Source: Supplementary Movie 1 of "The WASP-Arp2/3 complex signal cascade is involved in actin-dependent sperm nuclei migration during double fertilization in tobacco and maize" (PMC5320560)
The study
The authors isolate sperm cells and female cells from maize and tobacco, fuse them in a dish, and follow the sperm nucleus inside the female cell. They then use inhibitors of the cytoskeleton and of related proteins to ask what the nucleus depends on.

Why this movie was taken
It is part of the basic description, without inhibitor, in maize (inbred line A188). The large round cell is an isolated egg cell. A sperm cell is brought to it in 0.1% BSA fusion medium (mannitol, pH 6.0); the small round body at its left edge in the first frame is presumably this sperm cell, though nothing is labelled. The clump at the upper left is not identified in the paper. Single panel, greyscale transmitted light, no fluorescent marker visible; inverted microscope, 63x objective, CCD camera. Frame interval and scale are not given for the movie, and no clock or scale bar is visible; the related still figure covers 240 s.

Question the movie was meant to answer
What happens to the sperm cell and its nucleus at and after contact with the egg cell, where and how fast, and does the egg cytoplasm change in appearance?

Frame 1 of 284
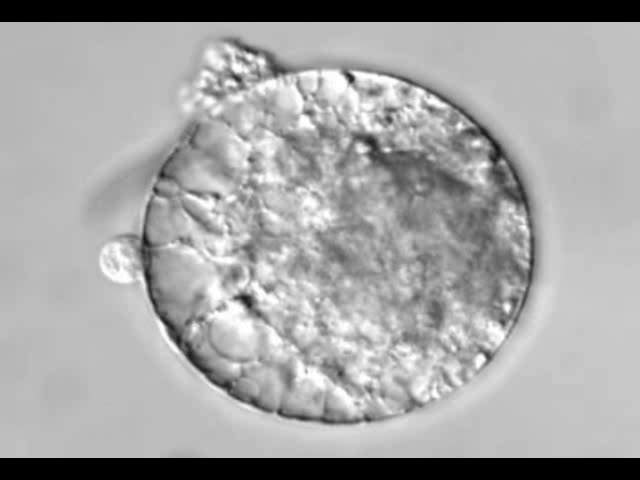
This is fertilization reduced to its two partners: an isolated maize egg and, presumably, one sperm cell, freed from the embryo sac and pollen tube that normally bring them together. Flowering-plant sperm cannot swim, so here the experimenter delivers it. Once the plasma membranes fuse, the sperm nucleus must cross the egg cytoplasm to reach the egg nucleus. In other flowering plants such as Arabidopsis and rice, the egg's actin filaments move it, rather than a sperm-derived microtubule aster as in many animals. The movie can show where the sperm enters and how its nucleus travels, but not the filaments themselves.

At this moment the gametes appear to be touching but not merged. The sperm, about a ninth of the egg's diameter, is still round and sits outside the egg's continuous edge, though transmitted light cannot exclude a small fusion pore. The egg looks intact and rounded, as expected of a cell without a rigid wall. Its cytoplasm is polarized: large, smooth vacuoles lie beneath the contact site, separated by thin strands, while dense granular cytoplasm fills the interior and opposite side. An entering nucleus would therefore probably have to follow the thin cortex or these strands. The egg nucleus cannot be identified with confidence; the darker interior region may contain it.

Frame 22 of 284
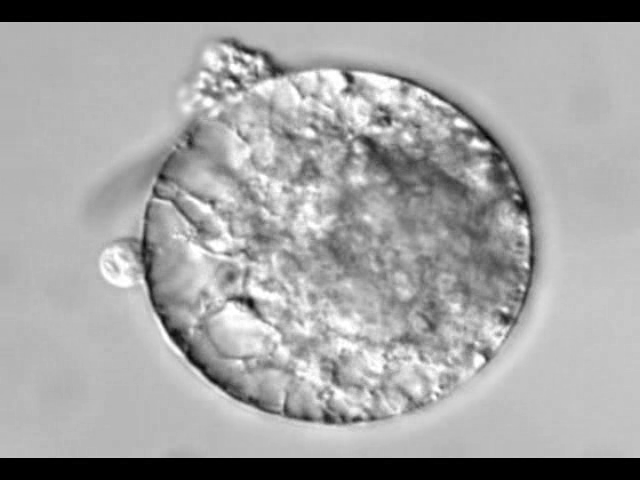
The egg is alive and rearranging its cytoplasm while the sperm still waits outside. Granules and small vacuoles shift gradually throughout the interior, and the strands between the large vacuoles bend and reposition. The thin strand that ran inward from near the contact site is no longer distinct, and the rounded vacuole below it has become more angular. In plant cells such movement usually comes from myosins carrying organelles along actin, with strands remodelled as the actin bundles shift; that is probably the motor here, though a small change in focal plane could also make strands and granules appear or vanish.

The sperm keeps its size, round outline and position against the egg, and its contents have not visibly passed inward, so there is still no sign of fusion. The egg's motion therefore cannot be read as a response to fertilization: it provides the baseline for judging any later change. The egg's own outline also holds steady, with no sign of swelling or collapse.

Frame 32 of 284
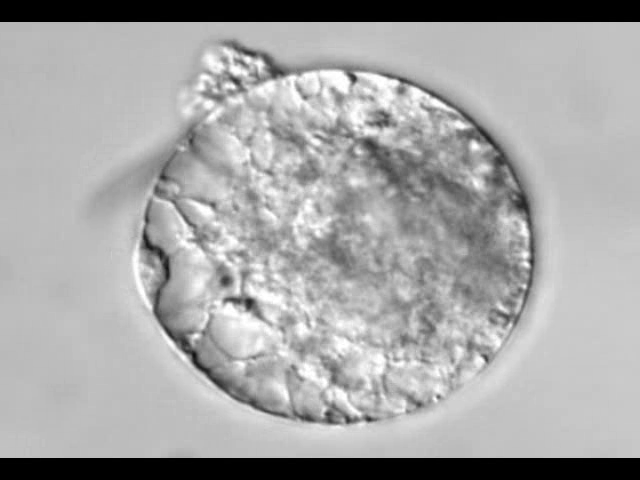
The sperm and egg have now fused, and the step is abrupt. The sperm stays round and separate through frame 29, becomes a low dome by frame 30, and by frame 32 is almost level with the egg surface, supporting its identification as the sperm. Neighbouring frames often repeat one image, so only a single intermediate stage was caught, and without a frame interval the true speed is unknown. A fusion pore probably opened and widened, letting the sperm membrane join the egg's. In Arabidopsis this step needs the sperm fusogen HAP2/GCS1 [PMC9953686]. Membrane tension pulling the small, strongly curved sperm flat, or a pressure difference, could drive the flattening without transport along actin.

The sperm contents now occupy a lens-shaped pocket between the egg's surface and the large vacuole, whose membrane is pushed inward with a sharp, scalloped edge. The vacuole thus deforms but still separates them from the interior. The sperm nucleus probably lies in this pocket, though it cannot be distinguished yet. Away from the entry site, the egg keeps its shape and granular texture, so no cell-wide response is evident.

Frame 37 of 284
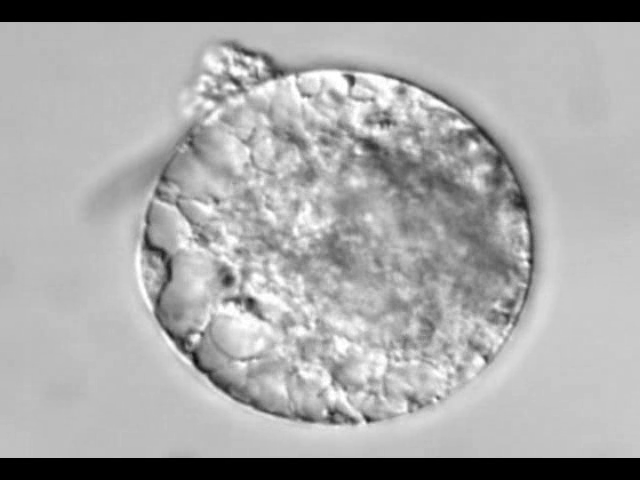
The sperm's contents stay where they entered, so the abrupt merger gives way to a much slower phase. The pocket between the egg surface and the large vacuole keeps its lens shape, grainy texture and scalloped inner edge, while the last slight bulge in the egg's outline flattens a little further. This fits membrane relaxation finishing after fusion, with the sperm nucleus, probably still in the pocket, not yet visibly transported. The egg's actin may need time to engage the nucleus, or the vacuole may simply block the direct route.

The egg's own cytoplasm keeps shifting gently. The vacuole beneath the pocket changes contour slightly, and a small refractile body becomes distinct at its far end, next to the cortex. That body is probably an organelle carried along the cortical cytoplasm or moving into focus; nothing is seen travelling to it from the pocket. Granularity and vacuole layout elsewhere are little changed, so there is still no clear egg-wide response to fusion.

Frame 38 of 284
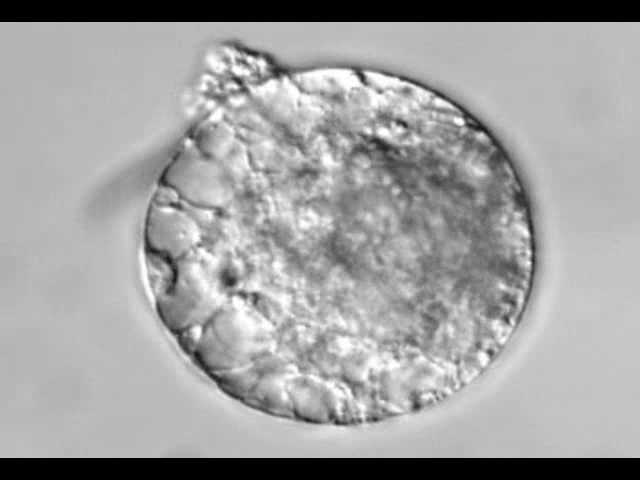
The sperm's contents are still held at the entry site, but their compartment has been reshaped: the long, scalloped lens is now a shorter, rounder pocket whose dark inner edge curves like a hook into the egg. The membrane bordering the vacuole may be relaxing around a compact body, possibly the sperm nucleus, but no nuclear outline is clear and nothing is seen leaving for the interior.

The egg's vacuoles change at the same time. Those flanking the pocket are rounder and differently divided, strands are redrawn near the clump and along the opposite cortex, and the egg's edge near the clump is slightly flatter. So wide a change in one frame, after such gentle drift, is more likely a recording gap, perhaps with some refocusing, than a sudden response to fusion. The clump and the dark granule inward of the pocket stay recognizable, arguing against a large focus shift. Ordinary actomyosin-driven streaming over unrecorded time could account for it, so no speed can be read here.

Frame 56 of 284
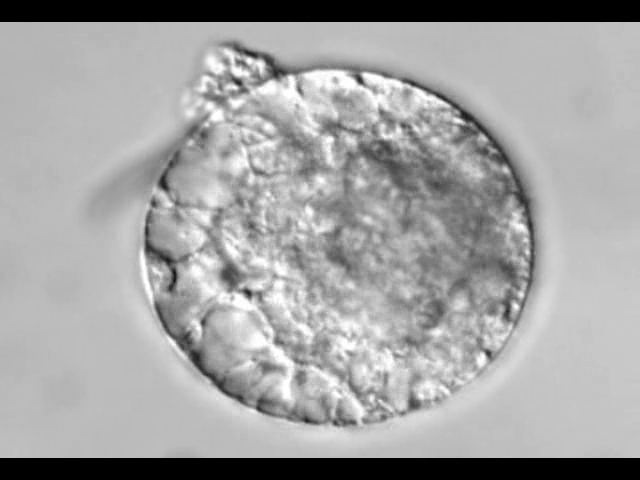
The sperm's contents remain held at the entry site while the egg's cytoplasm keeps remodelling around them. The hooked inner edge stays next to the cortex and still encloses a small grainy body, probably including the sperm nucleus, and nothing is seen leaving it. Fusion is therefore fast, but onward transport has not visibly begun.

The vacuoles change gradually. Near the clump, the partition between a small vacuole and its larger neighbour fades, suggesting that they merged or that the strand slid out of focus. The vacuole on the clump side of the pocket becomes more angular, and a streak of cytoplasm sharpens beside the dark granule, which barely moves. Actomyosin probably pulls on these strands. A rounded contour also emerges near the opposite cortex, perhaps a vacuole or the egg nucleus, but its identity is unclear. The return to slow, continuous drift supports a recording gap before frame 38, and the egg still shows no clear cell-wide response to fusion.

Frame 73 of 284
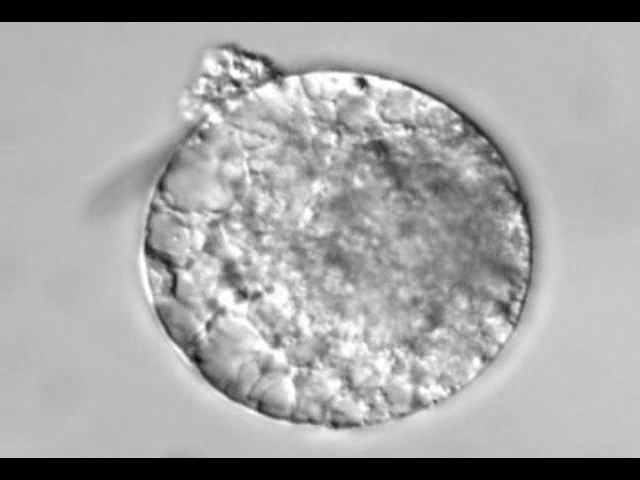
The sperm's contents are still held at the cortex where they entered, while the egg reshapes the cytoplasm around them. A small, pale, grainy body, about half as long as the sperm was wide, remains recognizable in the pocket; it keeps its distance from the egg surface and slides along the cortex by less than a tenth of the sperm's diameter. It may include the sperm nucleus, but no nuclear outline is resolved, so transport inward is still not evident.

The pocket's hooked inner edge straightens into an angular one without moving deeper, and the neighbouring vacuole has become polygonal. Strands pulling on the vacuole membranes, probably under actomyosin tension, could produce these corners. Deeper in, the large vacuole on the far side of the pocket from the clump loses its rounded inner border, and the granular cytoplasm beside it looks coarser. The dark granule inward of the pocket now looks like a small cluster, yet has hardly travelled. Organelles may be regrouping, but a slight focus change could add to this. The rounded contour near the opposite cortex has faded, leaving little support for calling it the egg nucleus.

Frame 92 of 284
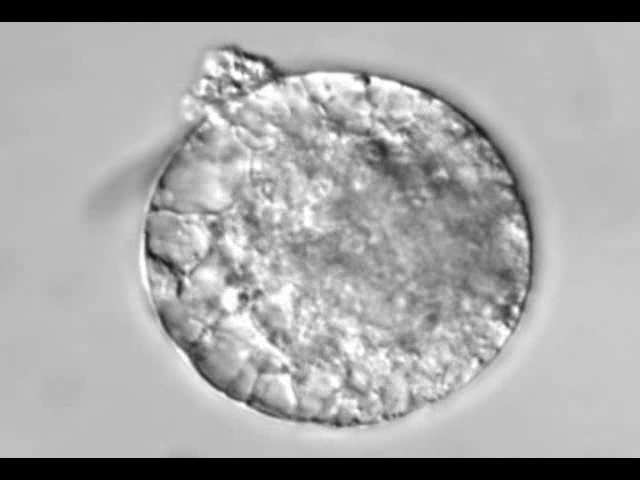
The sperm's contents lose their distinct form at the entry site, without any body being seen to leave. The small grainy body held in the pocket stays recognizable until about frame 77, then its outline breaks up and is gone by about frame 88. Over the same period the pocket's inner wall, steady until now, begins to creep away from the egg surface, by about a tenth of the original sperm's diameter. The contents may be mixing with egg cytoplasm, or the body, possibly including the sperm nucleus, may be turning or leaving the section. Nearby cytoplasm and the clump do not blur, so a general loss of focus is unlikely.

The egg's vacuoles also reorganize there. The compartment on the clump side of the pocket widens inward and becomes rounder, through vacuole fusion or water uptake or a changed optical section. The slanting part of the pocket's edge lengthens along it, while the part parallel to the cortex shortens. Small ring-like bodies, probably vesicles or small vacuoles, become distinct in the nearby granular cytoplasm, and a refractile globule sharpens beside the dark granules, which stay almost in place. No path links any of these to the pocket, so none can be called the sperm nucleus.

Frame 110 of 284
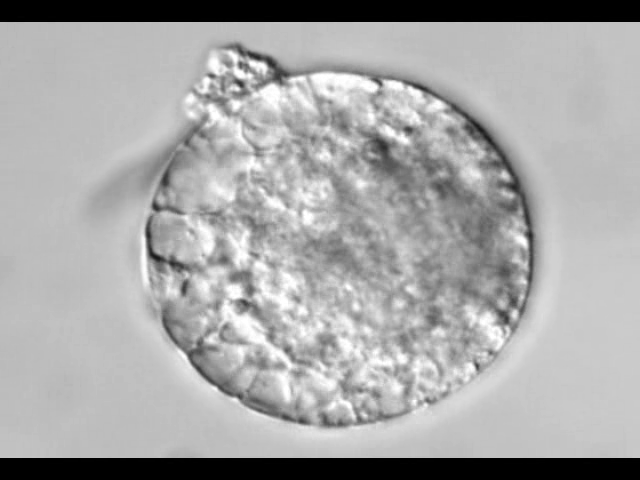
The pocket left by the sperm keeps loosening, and its contents still cannot be followed inward. Its inner wall separates from the slanting edge of the clump-side vacuole after about frame 96 and remains as a short dark piece, which creeps about another tenth of the original sperm's diameter away from the egg surface. Only diffuse grains are left between this piece and the cortex, with no discrete body. Continued mixing with egg cytoplasm could do this, as could strands reshaping the vacuole membranes; the slow creep of the wall is not evidence that a nucleus moves with it.

The egg meanwhile redistributes its vacuoles and organelles. The clump-side vacuole changes from a pointed polygon to a smooth, rounded compartment, and beneath the clump a curved membrane gradually rounds into a distinct vacuole, through swelling, fusion or a shifting optical section. Deeper in, small ring-like bodies give way to a rounded, granular patch near the size of the original sperm. Organelles probably gathered there; with no track from the pocket, it cannot be called the sperm nucleus. The refractile globule fades midway, probably by leaving focus, while a dark granule beside it persists. The egg stays intact, with no coordinated cell-wide change.

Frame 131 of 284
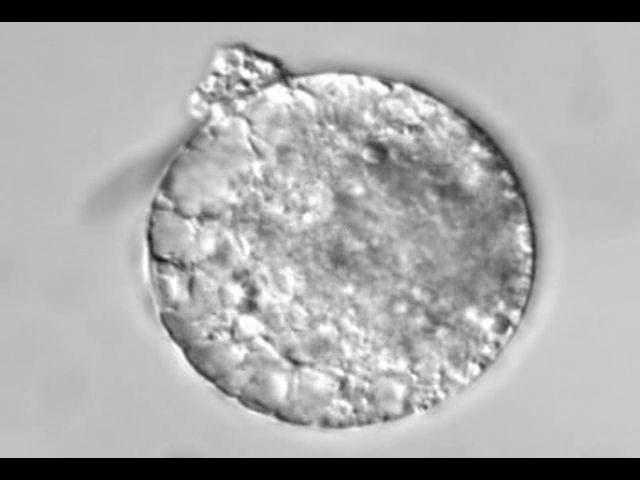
The egg is gathering granules into a more coherent body in its interior, while the sperm nucleus still cannot be traced from the entry site. The loose ring-like bodies there knit together, mostly by frame 121, into a granular patch with a smooth, curved inner margin, then barely move. It is now clearly wider than the sperm was, so it is unlikely to be the sperm nucleus alone. Organelles clustering around the egg nucleus are a reasonable guess, since plastids and mitochondria often surround that nucleus in plant eggs, but no nuclear envelope or nucleolus is resolved; an organelle cluster alone or a changing focal plane could also explain it.

Nearer the entry site, the dark granules draw into a tight cluster, and the once-rounded vacuole becomes angular again with a beaded strand along its edge, suggesting renewed actomyosin tension. The rounded vacuole under the clump loses its lower outline to a V-shaped strand, so that rounding was transient. These slow changes remain local, without a coordinated egg-wide response.

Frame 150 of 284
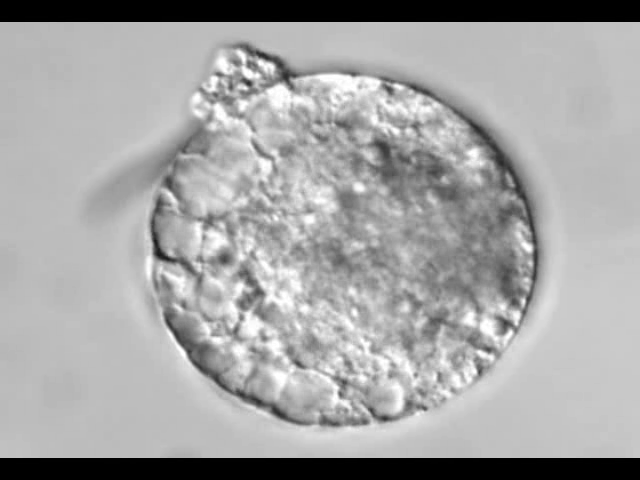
The egg is loosening the granular body it had gathered and dividing its peripheral cytoplasm into better-defined vacuoles, while the sperm nucleus remains untraceable. The body's curved margin blurs by frame 137 and is lost by frame 141, leaving scattered granules and a few fine, straight streaks. That weakens my guess that it was a cluster around the egg nucleus, which should be more durable; a passing organelle aggregate, or a structure leaving focus, fits better.

Near the entry site, the dark edge again bends inward from the cortex and borders a rounded vacuole, and other rounded compartments sharpen along the cortex away from the clump. Strand remodelling by actomyosin, vacuole swelling or a small focus change could each contribute. A dark granule beside the clump-side vacuole darkens in place, so it shows no sign of arriving from the pocket, and the older granule cluster hardly moves. The egg's outline stays steady, with no coordinated response.

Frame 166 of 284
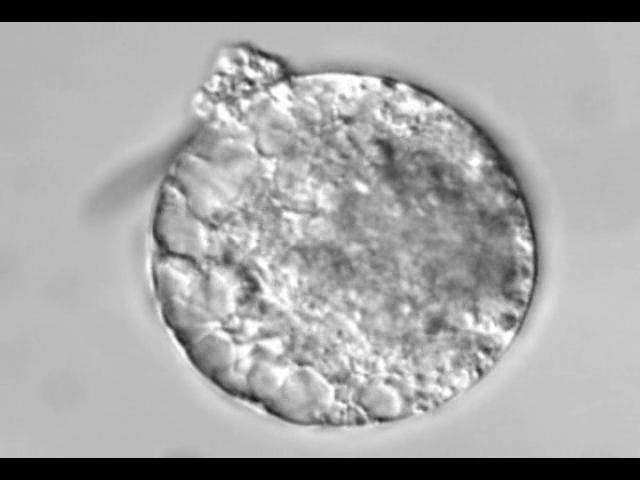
The egg keeps reshaping the cytoplasm just inside the entry site, mostly after frame 161, while the sperm nucleus remains unidentified. Granular cytoplasm replaces the small clear compartment beside the clump-side vacuole, and the dark granule there holds its place until about frame 161, then shrinks and fades. It follows no path inward, so it was more likely an organelle turning or leaving focus than a nucleus in transit. The older granule cluster also loosens without travelling away.

On the other side of the entry site, the rounded vacuole under the dark edge broadens, and its cortical neighbours become rounder and more sharply bounded. Vacuole swelling or fusion, with slackening strands between them, could do this. Because granules fade as these membranes sharpen, a slight focus change probably contributes. The dark edge itself stays anchored at the cortex, consistent with a lasting strand between vacuoles. The egg's outline is steady, and its granular far side changes only locally, so no egg-wide response is evident.

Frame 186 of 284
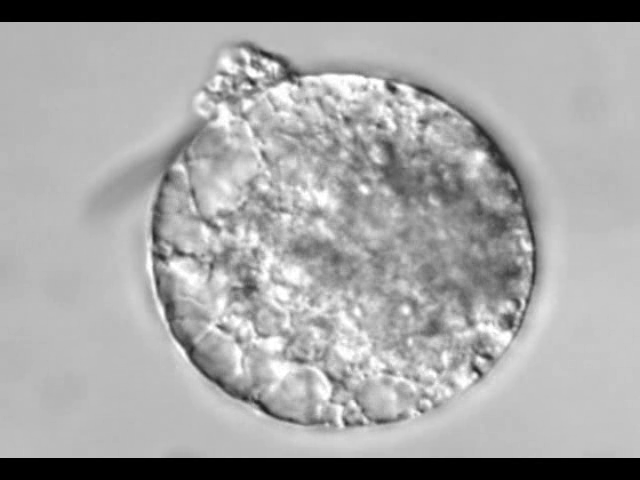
The egg redraws the partitions between its vacuoles and pushes granular cytoplasm into the region inside the entry site, but the sperm nucleus still cannot be followed. From about frame 173, the vacuole under the clump gains straight, sharply bounded sides, while the ridge that divided its outer part fades. Stretched cytoplasmic strands, probably under actomyosin tension, could straighten its membranes as neighbouring compartments merge, although a different optical section could look similar.

Beside the entry site, granules and a short strand gradually replace the rounded vacuole under the dark edge. The edge itself frays at its cortical anchor by about frame 173, and by frame 179 a gap separates the cortical end from the rest, so this strand was long-lived but not permanent. The old granule cluster condenses into a dark, round body around frames 176 to 179, then spreads out again where it lies. A nucleus should keep its shape, so reversible organelle grouping or passage through focus fits better. Small vacuoles also appear just inward, but the egg's outline stays steady and no coordinated response is evident.

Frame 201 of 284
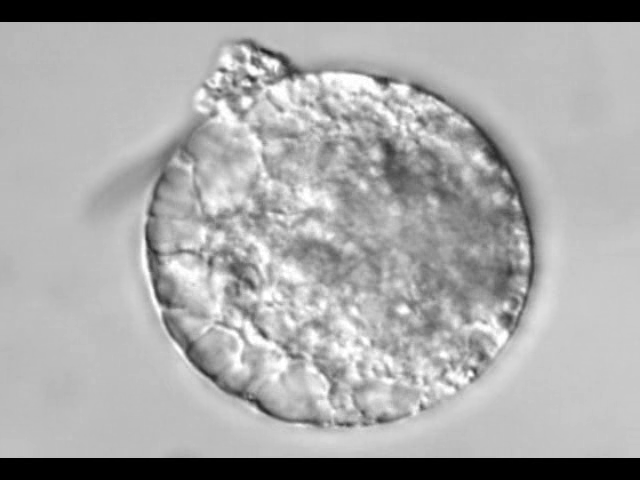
The egg sharpens the boundary between its vacuole-rich cortex and its granular interior, while the sperm nucleus still cannot be identified. Along the entry side away from the clump, beads of cytoplasm line up into a more continuous, scalloped border, and one cortical vacuole becomes clearly rounded by frame 201. At the entry site, a thick, broken strand thins into a nearly continuous line running inward from the cortex. Cytoplasm draining from the strands, vacuole swelling and actomyosin tension could each contribute, as could a slight focus change, since vacuoles farther round the cortex blur.

Just inward, the old granule cluster stays diffuse until about frame 196, then by frames 199 to 201 shows curved, dark edges around a rounded form roughly the original sperm's size. Its position near the entry site makes it a possible place for the sperm nucleus, but it formed where granules already lay, with no track from the cortex. Regrouped organelles remain at least as likely; persistence or movement as a unit would be more telling.

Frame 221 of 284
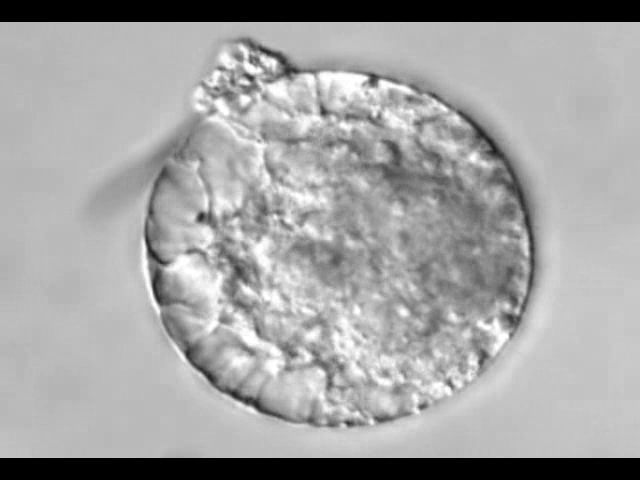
The egg is extending its vacuole-rich, strand-partitioned cortex around the far side of the clump, while the sperm nucleus still cannot be followed. From about frame 208, a radial strand sharpens there, and by frame 221 clear compartments separate the plasma membrane from a straighter granular border. Vacuole swelling and actomyosin-tensed strands could displace organelles inward. Because the rounded cortical vacuole on the opposite side of the entry site blurs meanwhile, some of this is probably a shift in focal plane.

The candidate rounded form inside the entry site does not persist: its curved edges break up between about frames 208 and 218, leaving an irregular granular streak, so regrouped organelles now look likelier than a nucleus. Next to it, the partitioned clump-side compartment becomes smoother, perhaps by vacuole merger. At its inner margin a dark band compacts into a small granule between about frames 211 and 216, near where one faded earlier. By frame 219 the granule has shifted toward the cortex by roughly a quarter of the original sperm's diameter. It therefore emerges at the granular border and moves outward, the wrong direction for a sperm nucleus coming from the pocket; it is probably an organelle. The egg's outline remains steady.

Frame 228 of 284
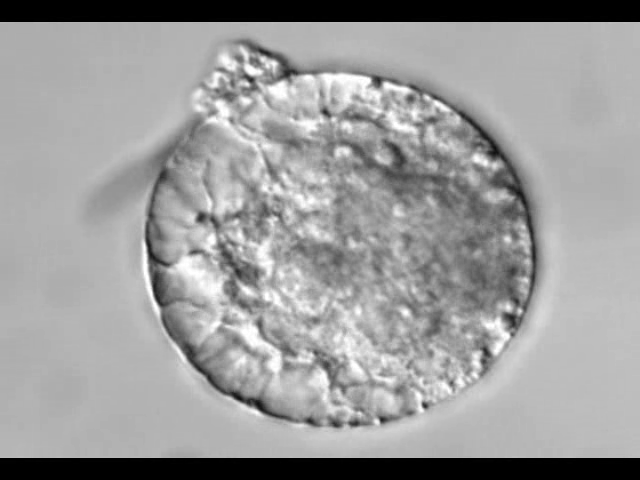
The egg re-partitions the vacuole space beside the entry site, on the clump side. Fine strands appear across the compartment that had just smoothed out, and they converge on the dark granule at its inner margin, with one running on into the granular interior. The granule hardly moves, so it now looks more like cytoplasm or an organelle held at a strand junction than cargo in transit. Actin bundles probably run through these strands and tension them, although a slightly different optical section could also reveal existing partitions.

Just inside the entry site, the granular streak tightens into a compact, spindle-shaped dark body by frame 225, then looks less sharply bounded by frame 228. It gathers where granules already lay, and again favours reversible organelle grouping over an arriving sperm nucleus. On the far side of the clump, the cortex is more finely subdivided, and a ring-like body sharpens farther inside, probably a small vacuole. The sperm nucleus remains untraceable, and the egg's outline is steady.

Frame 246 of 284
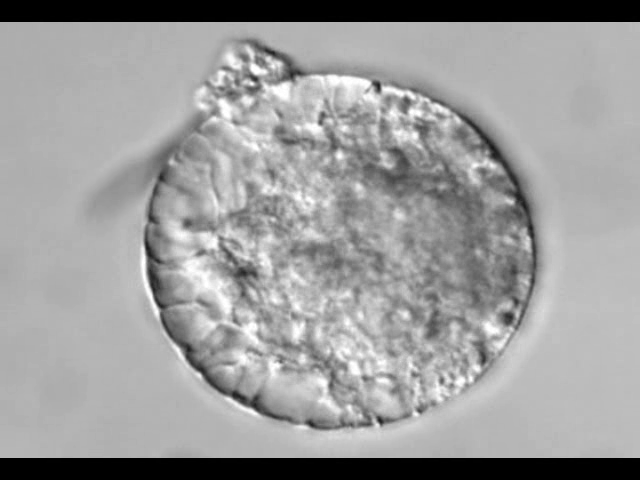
The egg spreads granular cytoplasm over the inner part of the clump-side vacuole and divides its entry-side cortex into narrower compartments, while the sperm nucleus remains untraceable. The vacuole's sharp inner partition dissolves between about frames 237 and 246, leaving elongated, folded compartments nearer the cortex. Streaming organelles and strand remodelling, probably driven by actomyosin, could do this, although a slightly different optical section would also redraw these membranes.

The dark granule leaves the strand junction and moves toward the cortex, by about a quarter of the original sperm's diameter, fastest after frame 240. It dims a little but stays continuous, while the strand leading inward from the junction fades. Cargo carried along another strand, or slackening of the junction, could shift it; its outward path again argues against a sperm nucleus. Where the inward strand ended, coarse granules give way to a finer-grained, loosely rounded patch, with no track from the entry site and no nuclear envelope. Nearby, the spindle-shaped body opens into roughly parallel streaks by frame 237, suggesting organelles drawn out along a strand rather than a compact nucleus. Dark bodies also sharpen at the opposite cortex, but the egg's outline is steady and no coordinated response is evident.

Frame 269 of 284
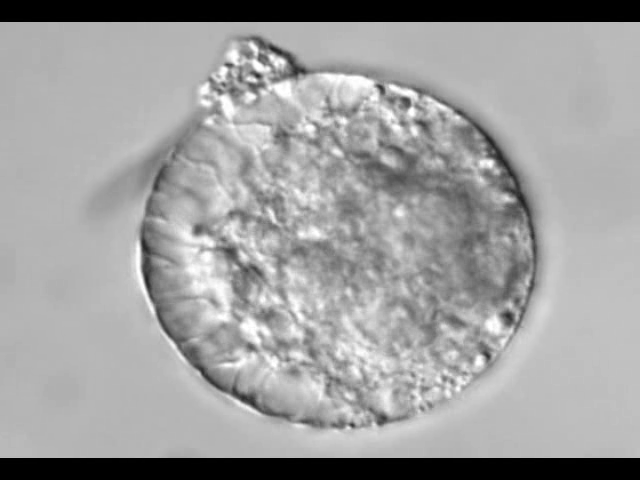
The egg sends the small dark granule back from its outward excursion: the same granule that left the strand junction now returns toward the granular interior. It pauses until about frame 250, then moves steadily inward, and by frame 269 meets the granular border where a strand leads inward. The return covers about a third of the original sperm's diameter and takes the granule roughly to its earlier depth below the surface, so this is a to-and-fro movement rather than one-way transport. Myosin carrying an organelle along actin in alternating directions, or strands pulled in and out, could do this. The granule is much smaller than the sperm and came from the interior side, so it is more likely an organelle than the sperm nucleus, which remains untraceable.

The entry-side cortex becomes divided by straighter, more parallel radial strands, mostly after frame 261, consistent with renewed actomyosin tension, while folds in the clump-side vacuole smooth out. The clump's globules also sharpen, so a small focus change probably contributes. The parallel streaks inside the entry site stay put, and no egg-wide response is evident.

